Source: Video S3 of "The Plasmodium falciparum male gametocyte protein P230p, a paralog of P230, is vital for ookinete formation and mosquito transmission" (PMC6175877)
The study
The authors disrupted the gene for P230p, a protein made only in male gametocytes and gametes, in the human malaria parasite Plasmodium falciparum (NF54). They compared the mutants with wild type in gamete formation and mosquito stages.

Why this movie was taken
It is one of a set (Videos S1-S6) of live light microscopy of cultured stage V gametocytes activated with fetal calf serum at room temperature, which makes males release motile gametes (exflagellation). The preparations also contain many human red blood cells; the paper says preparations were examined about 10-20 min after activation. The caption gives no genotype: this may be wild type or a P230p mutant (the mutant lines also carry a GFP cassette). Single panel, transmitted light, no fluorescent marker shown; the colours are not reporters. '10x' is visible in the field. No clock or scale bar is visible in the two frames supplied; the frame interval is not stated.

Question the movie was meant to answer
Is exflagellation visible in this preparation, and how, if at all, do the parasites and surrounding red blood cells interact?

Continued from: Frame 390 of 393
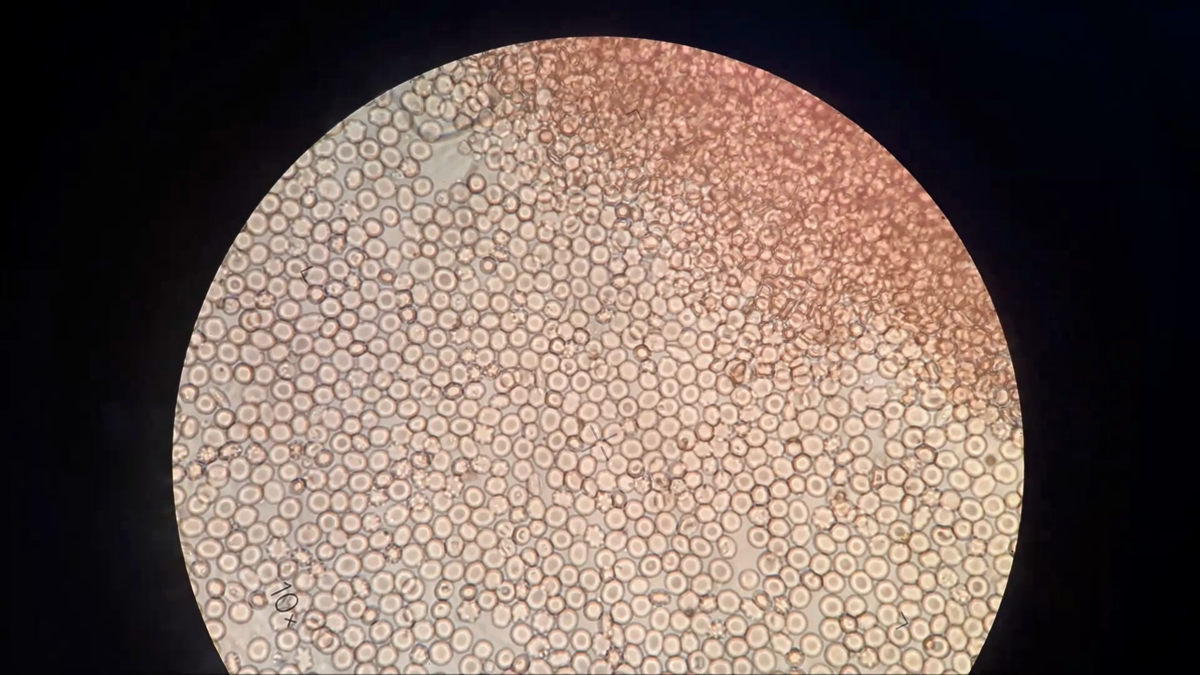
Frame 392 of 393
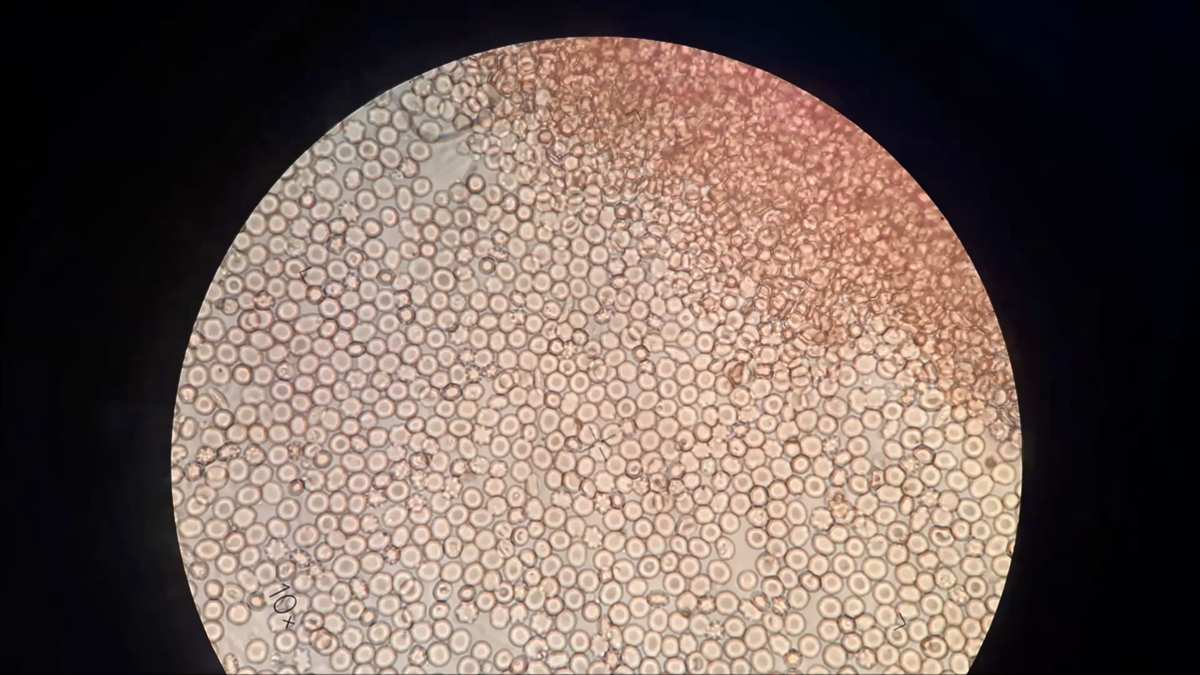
The red cells do not rearrange over these last frames, and the dark bodies make only small movements: the one that crossed from the pile sits in the gap beyond its disc, and another lies free in open fluid. The discs they passed over remain in their original arrangement, and the clear spaces and the pile's margin hold.

The final state is therefore many separate mobile bodies without a rosette. Exflagellating males whose gametes fail to hold red cells would leave the sheet like this, because a body can be driven about without gathering cells. Only the stack at the pile's margin gives a plausible sign of red cells being pulled. No gamete is resolved and no genotype is stated, so the movie cannot assign the weak attachment to loss of P230p.

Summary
In this system, fetal calf serum and cooling mimic the mosquito midgut. From other work, activated male gametocytes round up, replicate their DNA and release beating microgametes, which may attach to red cells and gather them into exflagellation centres.

The movie shows at least ten small, dark, granular bodies moving separately over and between red cells that stay still. No clock is given, so times are frame numbers. They are active from frame 1 to 392, each about half a red cell wide, and most travel half to one and a half red-cell widths in all. One works its way from an oval cell at the pile (frames 1-257) onto the next disc (299) and off its far rim (390). Another leaves the compact clump for an adjoining disc (about 372). One enters at the field's edge by frame 238. Discs and echinocytes keep their places. Only stacked cells at the pile's margin turn, at one site until about frame 151 and at another repeatedly, from about frame 25 to 372.

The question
Exflagellation is probably visible, but as lone mobile bodies without rosettes. Their size, granular darkness and persistent, independent motion fit males with beating gametes. A pale vesicle of similar size wandered about 1.8 pixels in 30 frames, while six tracked bodies moved 6-10 (a red cell is about 22). No gamete is resolved and the frame interval is unknown, so passively moving debris is not excluded.

The bodies pass over red cells without dragging or collecting them. Video S1 of the same set looks different: its moving sites are rosettes, mostly two to five red cells in area, against about 0.6 to 1.9 here. Video S4, a closer view, shows similar lone bodies. In other work, males that form no centre often float on or above the red-cell layer [PMC2851734], and *P. falciparum* males lacking the related protein P230 fail to attach to red cells [PMC2851734]. The pattern here resembles weak attachment, but without a genotype it cannot be assigned to P230p.

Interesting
First, bodies cross discs without moving them (for example frames 342-390). Gametes may be beating but not binding; my confidence is moderate. High-speed imaging at higher magnification with a live DNA dye would show whether gametes are present, and comparing wild type with mutant would test binding.

Second, a stack of red cells at the pile's margin turns back and forth beside a dark body. It may be a weak contact between gametes and one or two cells, or loose cells being pushed; my confidence is low. Unactivated preparations would show how much such stacks wobble passively.

Third, a slender cell stays elongated from frame 1 to 392. It might be a gametocyte that did not respond to activation, but a red cell on edge is equally plausible. Staining for parasite DNA and a gametocyte marker such as Pfs16, then tracking rounding after activation, would decide.

